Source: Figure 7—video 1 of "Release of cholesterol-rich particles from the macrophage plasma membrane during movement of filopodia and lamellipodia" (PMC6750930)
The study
Earlier work had found particles of about 30 nm, containing cholesterol, on the substrate around cultured mouse macrophages. The authors ask how the particles get there and which pools of cholesterol they contain, combining live-cell imaging, scanning electron microscopy (SEM) and NanoSIMS isotope imaging.

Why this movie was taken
It is the live-cell part of a correlative experiment in which the same cell was later labelled with two cholesterol-binding proteins and imaged by SEM and NanoSIMS. It shows a mouse peritoneal macrophage given vehicle only (DMSO, the control for a focal adhesion kinase inhibitor), in medium with 10% FBS, on a gridded glass-bottom dish coated with iridium and poly-D-lysine. Single panel, greyscale, no fluorescent marker; the exact contrast method is not stated. Images every 5 min, described as a 24 h period; no clock or scale bar is visible in the first and last frames. A red arrow marks an area of the cell chosen by the authors; the white box marks the area later imaged by SEM and NanoSIMS.

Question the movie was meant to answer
How do the macrophage's edges and extensions behave on the substrate over time, especially in the area later boxed?

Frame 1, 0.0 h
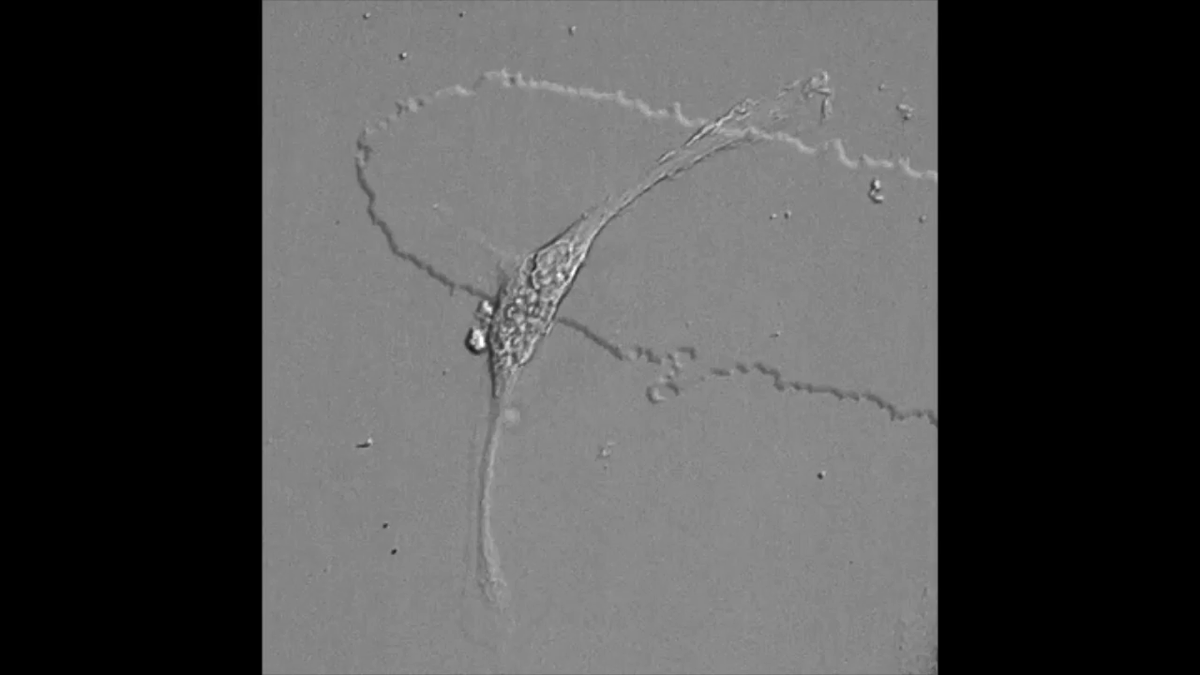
This mouse peritoneal macrophage probably holds its substrate through actin-rich lamellipodia and integrin-based adhesions, helped by charge attraction to the poly-D-lysine coat; none of these is labelled. Adhesions generally have to be built at advancing edges and taken apart where the edge withdraws. In fibroblasts, focal adhesion kinase shortens adhesion lifetime [PMC3430618]; this cell received only vehicle, so its turnover should be intact. Plasma membrane cholesterol exists in several pools, some accessible to binding proteins and some sequestered with sphingomyelin [PMC4086274]. The experiment asks whether the way edges attach and let go could account for the roughly 30 nm cholesterol-containing particles found around such cells; those are far too small to see here, so the movie can report only edge behaviour.

At the start the macrophage is stretched and polarised along one axis. Its thick body is packed with vesicles, probably endosomes, lysosomes or lipid droplets, beside a smoother-bordered oval that is probably the nucleus. Two long processes leave opposite ends: one broadens into a ruffled, ridged tip, the other is thinner and ends in a faint, flat fringe, suggesting anchorage at both ends. A very faint, flat border also lies beside the body. One frame cannot say which end is advancing or retracting. The jagged looping line passing beneath the cell is probably the dish's engraved grid, not a cell product.

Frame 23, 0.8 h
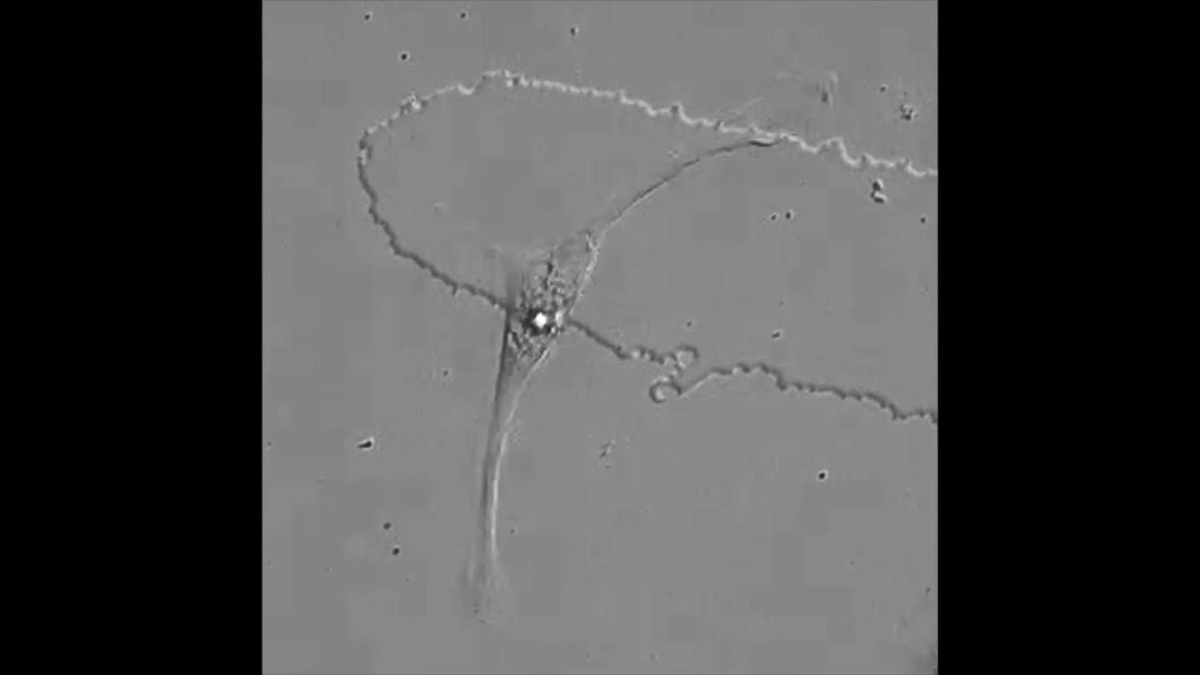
The macrophage empties its ruffle-tipped arm within about 20 min, while the other arm builds a foot and drains it again. The first arm is still a broad, ridged band at 0.2 h but a slender strand by 0.4 h, and it stays thin to 0.8 h. Its tip does not simply vanish: at 0.4 h it stands up as a tall, refractile fold beyond the strand, then flattens to faint traces by 0.7 h. A transient ruffle in thin, attached membrane is more likely than captured debris, but material left behind is possible. Actomyosin contraction with weakening adhesion probably drives the thinning.

The opposite arm spreads a ridged foot over its fringe at 0.4 h, and by 0.6 h thick cytoplasm has drawn back to leave a faint film on the same ground. That arm also widens at its base. Meanwhile the body flattens, and a thin, fan-like lamella spreads sideways over the faint border already beside it, probably by actin polymerisation.

The refractile particles, at least two pieces, move from beside the body onto it by 0.4 h and then lie over its centre. The cell has probably captured them, but surface transport and phagocytosis cannot be distinguished here.

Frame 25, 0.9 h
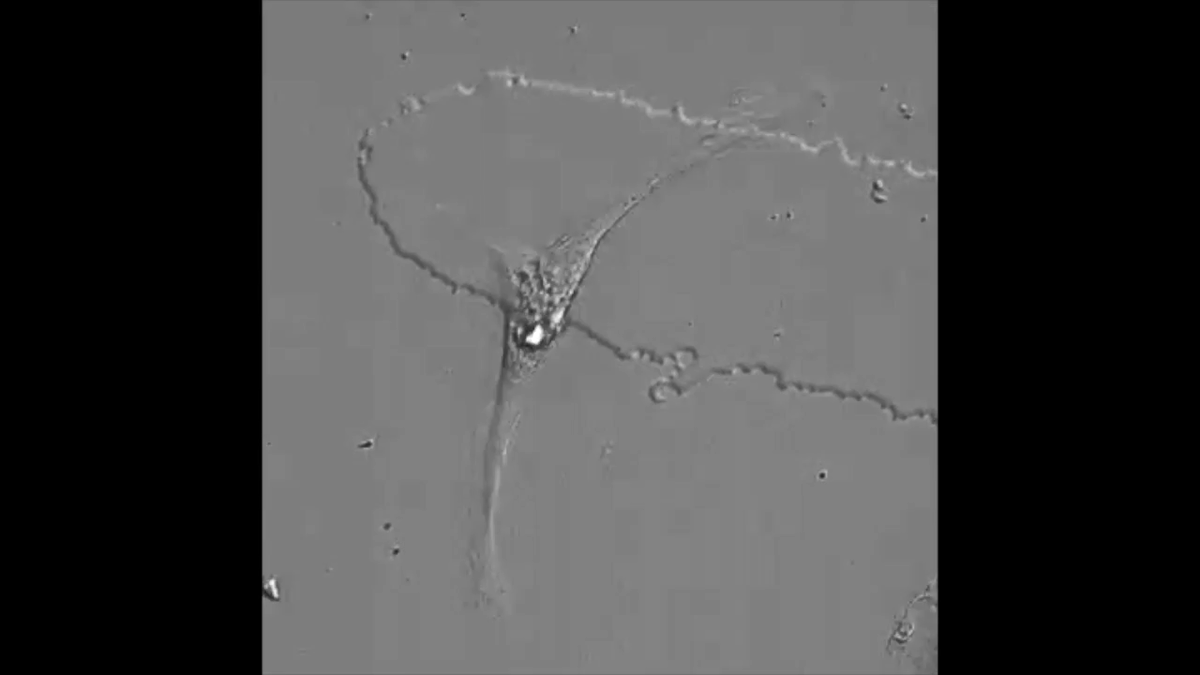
The macrophage has partly reversed its redistribution: cytoplasm is moving back into the arm that had thinned, while the opposite arm now narrows. The recovering arm widens from its base, granules spread into it, and its far end opens from a taut strand into a flat, ridged fan. Renewed actin-driven spreading there is probable, so the earlier thinning was not the start of a one-way retraction.

The faint structure at that arm's outermost former tip is now only just visible, while flat ridges lie nearer the body. This favours a thin, still mobile lamella over material left behind, although compression hides faint detail here and deposits too thin to see cannot be excluded.

The opposite arm loses its broad base and is now a narrow core flanked by faint borders, yet its terminal fringe barely moves. Its tip adhesions apparently hold as cytoplasm drains from the shaft. The captured particles shift toward this arm's base, still associated with the body. The neighbouring cell, whose edge has come into view intermittently since 0.2 h, ruffles again without contact.

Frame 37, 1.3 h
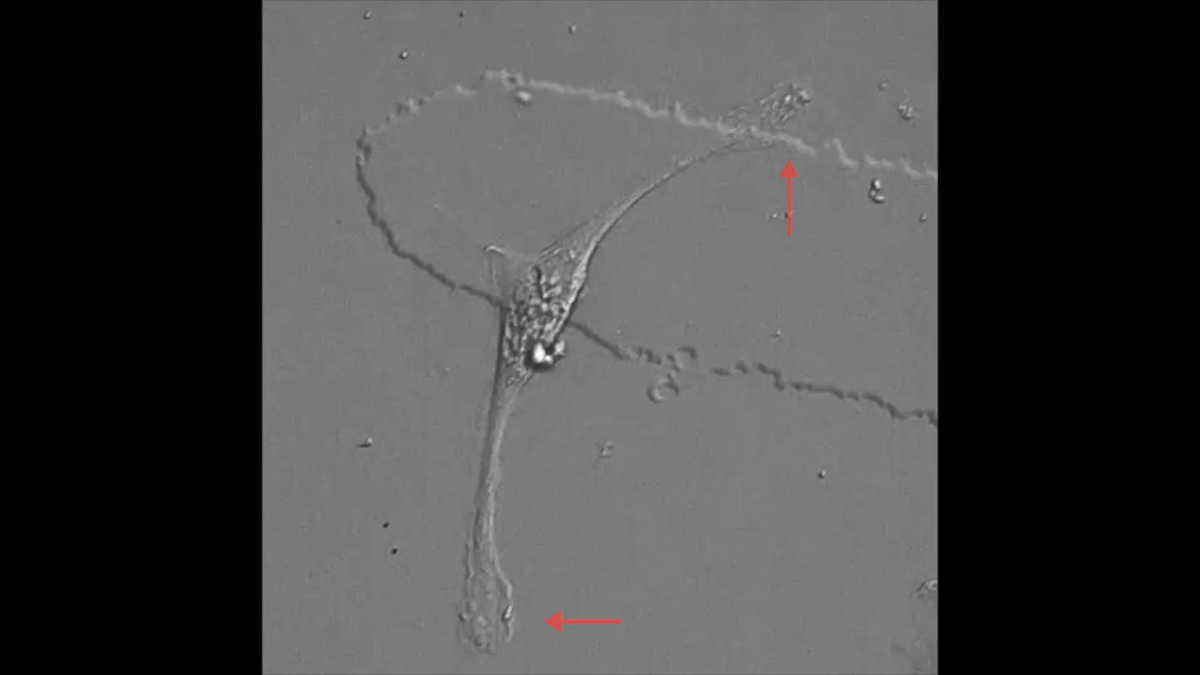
The macrophage is rebuilding protrusions at both of its ends, the two places the authors now mark with arrows. In the arm with the long-lived fringe, the thick cytoplasm first draws back to a small bulb, leaving the faint fringe beyond it. Cytoplasm then returns, and by 1.3 h the arm ends in a broad, ridged foot that covers that ground and reaches slightly past it. The opposite arm splits briefly into parallel ridges, narrows to a strand, and then forms a granular, ruffled tip near its earlier limit. Renewed actin polymerisation probably drives both tips, with cytoplasm flowing in; the sharper last frame exaggerates the fine texture.

The earlier idea of a simply stable tip anchor needs refining: cytoplasm withdrew and came back while only a thin fringe persisted. That fringe could be attached membrane or deposited material, and the same ground is repeatedly vacated and re-covered. The particles now bulge from the body's margin, which favours surface attachment over complete engulfment.

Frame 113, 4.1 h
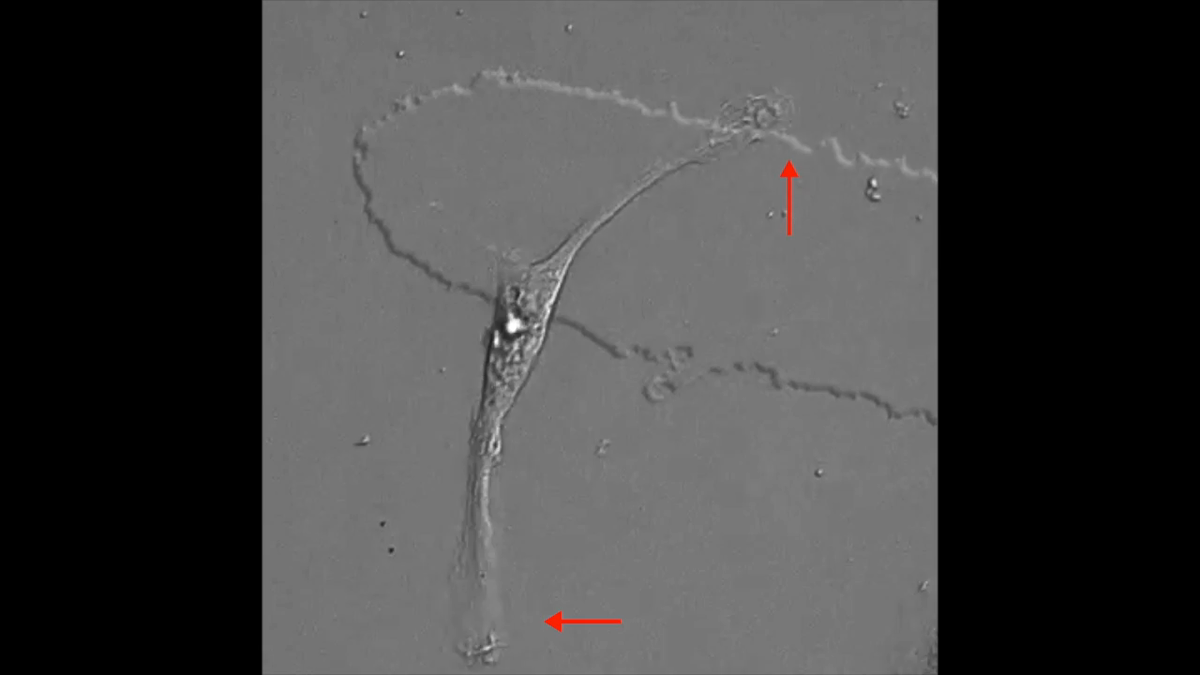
The macrophage keeps extending and withdrawing both ends over the same ground, without net migration, and the two arms largely take turns. The fringed arm spreads a broad, ridged foot by 2.0 h and a wider fan at 2.3 to 2.6 h while the opposite arm is slim. The fan then thins by 3.2 h as the opposite arm widens and ruffles. From 3.5 to 3.9 h the order reverses: the fringed arm builds its broadest foot so far, pushing past its earlier limit, while the other arm is only a strand with a faint patch beyond it. By 4.1 h the foot has drained to a slim core with a flat film leading to a small ridged patch, and the other arm has regrown a rounded, ruffled tip, slightly closer to the body than at the start. Shared cytoplasm or tension could couple the arms. Edge adhesions probably outlast the local loss of cytoplasm, leaving attached membrane that could tear or peel; no detached fragment is resolved.

Granular cytoplasm has also moved into the fringed arm's base, elongating the body. The captured particles, clearly two at 2.8 h, cross from one body margin to the other by 3.1 h, then move back over the centre. Surface transport remains plausible, though uptake is not excluded.

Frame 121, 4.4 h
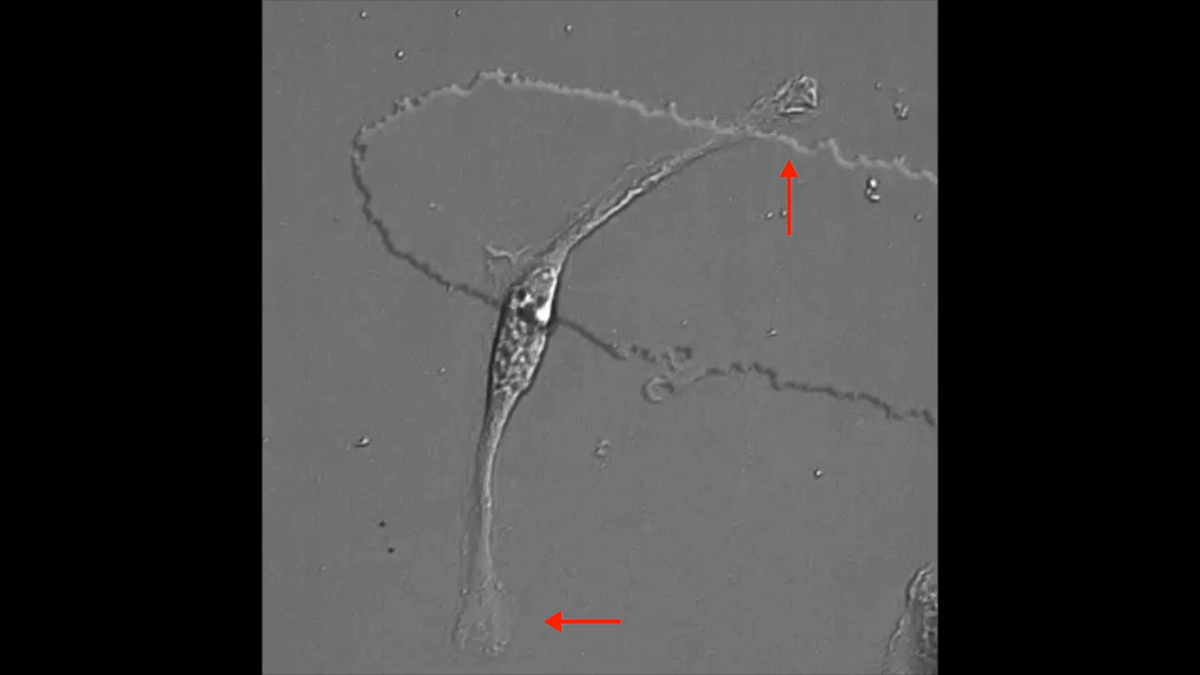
The macrophage fills and extends its ruffle-tipped arm while the fringed arm empties, and its body cytoplasm pulls inward from a side lamella whose edge stays on the substrate. At 4.2 h a broad lamella with a ruffled margin spreads sideways from the body, beside the base of the ruffle-tipped arm, probably by actin polymerisation. It is faint by 4.3 h, and by 4.4 h the body is a compact, more strongly contoured spindle, which suggests actomyosin contraction. A thin ridge remains at the lamella's former margin, joined to the body by faint strands, so cytoplasm can apparently withdraw faster than edge adhesions release. This ridge could be attached membrane or left-behind material; detachment is not seen.

The ruffle-tipped arm widens into parallel ridges and advances past its 4.1 h end, back to about its starting limit, ending in a compact ridged tip linked by a faint neck. The fringed arm hollows into two ridged lobes around a film at 4.2 h, then is a thin, granular fan over the same ground. One arm fills as the other empties, which fits a loose see-saw. The captured particles move from the body's centre to its opposite margin.

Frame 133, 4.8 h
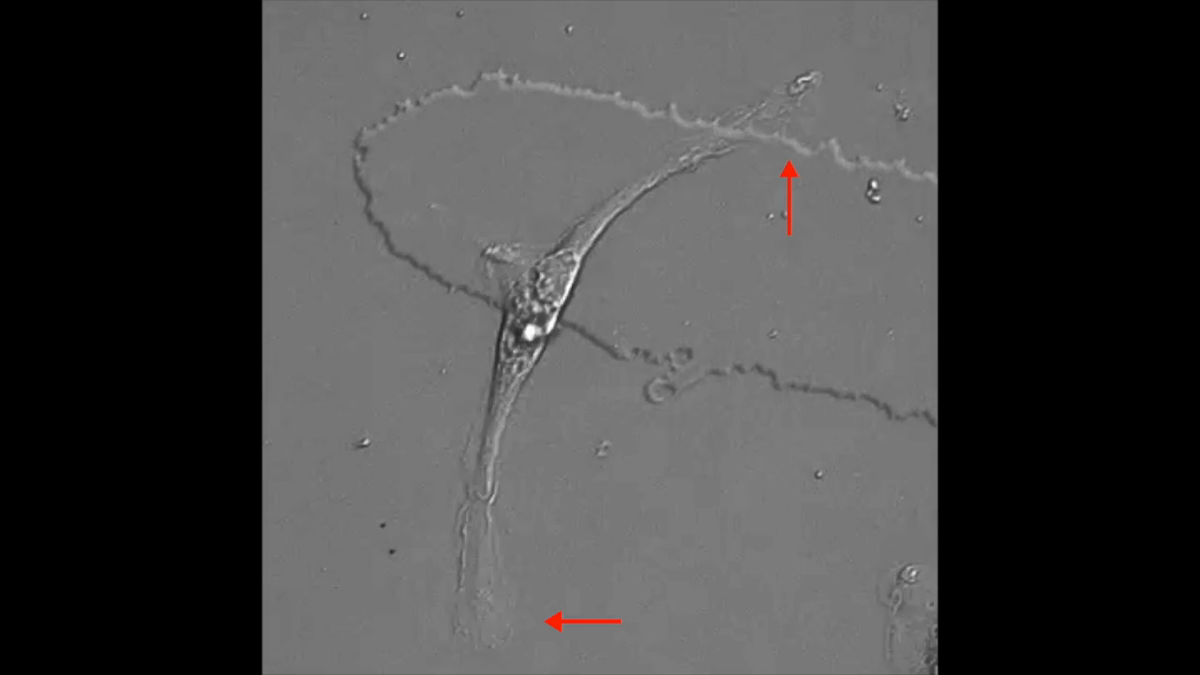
The macrophage withdraws cytoplasm from the ends of both arms faster than their edges let go. In the fringed arm, the fan holds until 4.6 h, then its thick cytoplasm forks around a faint film at 4.7 h. By 4.8 h it has drawn back to a concave end partway along the arm, with two thin edges still reaching the old tip. This shape suggests contraction against adhesions concentrated along the sides, with thin membrane, deposited material or both between them. The ruffle-tipped arm is wide, with parallel ridges, at 4.5 h and ends in a ruffled fan at 4.6 h; only then does it thin distally, its core trailing a faint web to a small ridged tip by 4.8 h.

Beside the body, cytoplasm refills the lamella behind the earlier marginal ridge, raising a rounded ruffle at 4.5 h, then recedes to leave a ruffled patch on a faint sheet. That reuse favours the ridge having been attached, living membrane rather than debris, though material too small to resolve could still be shed. The captured particles continue shuttling across the body.

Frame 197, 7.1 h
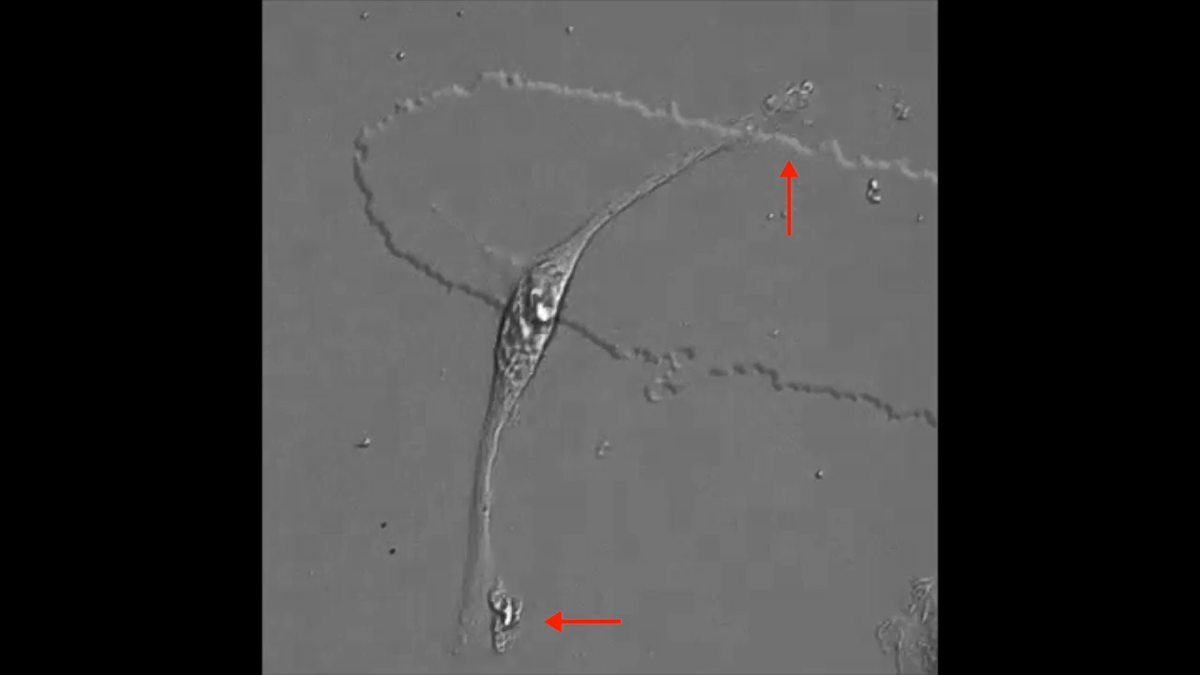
The macrophage keeps cycling its two anchored arms, while its third, sideways protrusion is largely withdrawn. The fringed arm refills into a broad, ridged foot from 5.2 to 5.5 h that oversteps its earlier limit. Thick cytoplasm then pulls back, leaving the margins behind as ridges at 5.6 h and a thin, faint end around 6.0 to 6.5 h. A second ridged foot is rebuilt on that ground from 6.6 to 7.0 h, then collapses; by 7.1 h a tall, refractile, folded lobe stands beside a faint tip. It is probably a lifted ruffle or contracted lobe, though captured debris is possible. The other arm is wide, with parallel ridges, at 5.8 to 6.2 h, while the fringed arm is faint, and drains to a strand by 6.5 h as the second foot forms. It ends in small ridged lobes whose continuity with the arm is unclear.

The lateral lamella ruffles until 6.5 h and is then drawn in, leaving a faint streak outside the body at 6.7 and 7.1 h. This could be a retraction fibre or deposited membrane, so material left behind there is again plausible. The body ends as a compact spindle, consistent with contraction. The captured particles protrude from first one margin, then the other, favouring surface attachment.

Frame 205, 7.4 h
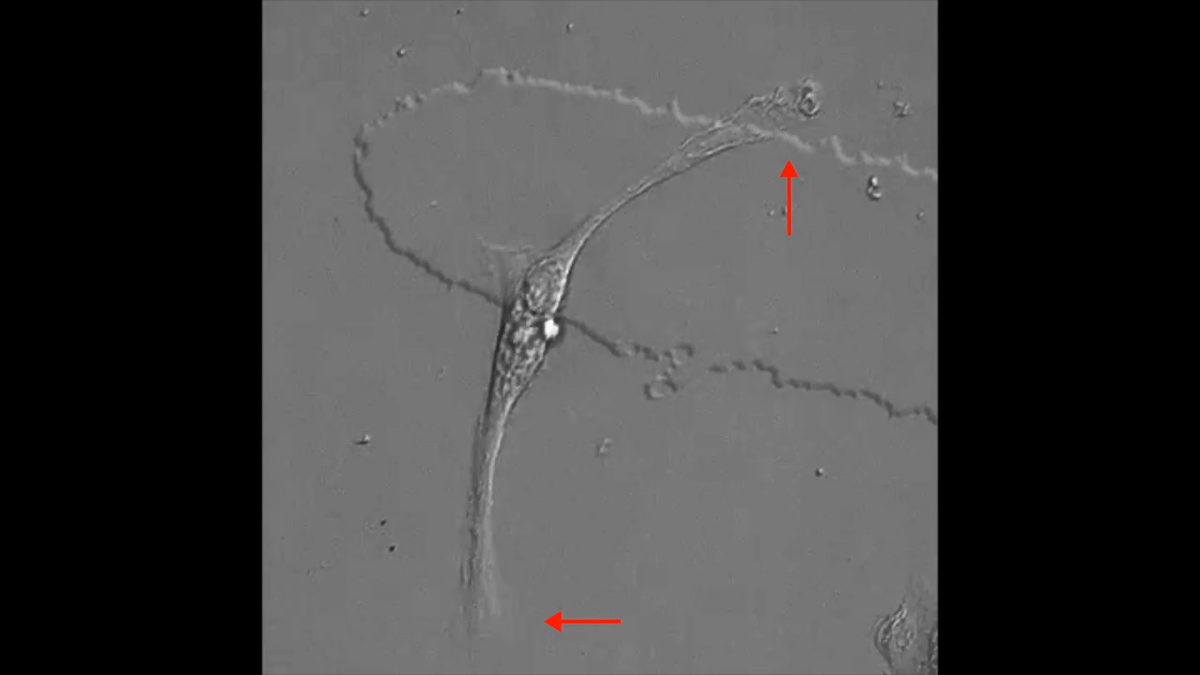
The macrophage shifts protrusion away from the fringed arm toward the ruffle-tipped arm and its side. The tall lobe beside the fringed tip is gone by 7.2 h, when a ruffled margin spans the arm's end. Such fast loss favours a transient ruffle or contracted lobe over captured debris. A refractile fold appears at that arm's base at the same time; it could be the same material carried inward, but the link is not resolved. The tip still ruffles at 7.4 h, then within about one imaging interval it thins to a faint, streaky film, probably membrane still held by adhesions.

The other arm widens distally into ridged branches that reach its terminal lobes, so those lobes were probably still connected. A thin lamella also regrows beside the body, its edge running along the earlier outlying streak and ending at the same corner. The streak is therefore re-used rather than lost, which suits an attached retraction fibre, although residue on that ground is not excluded. The captured particles move along the body toward the fringed arm and bulge from its margin.

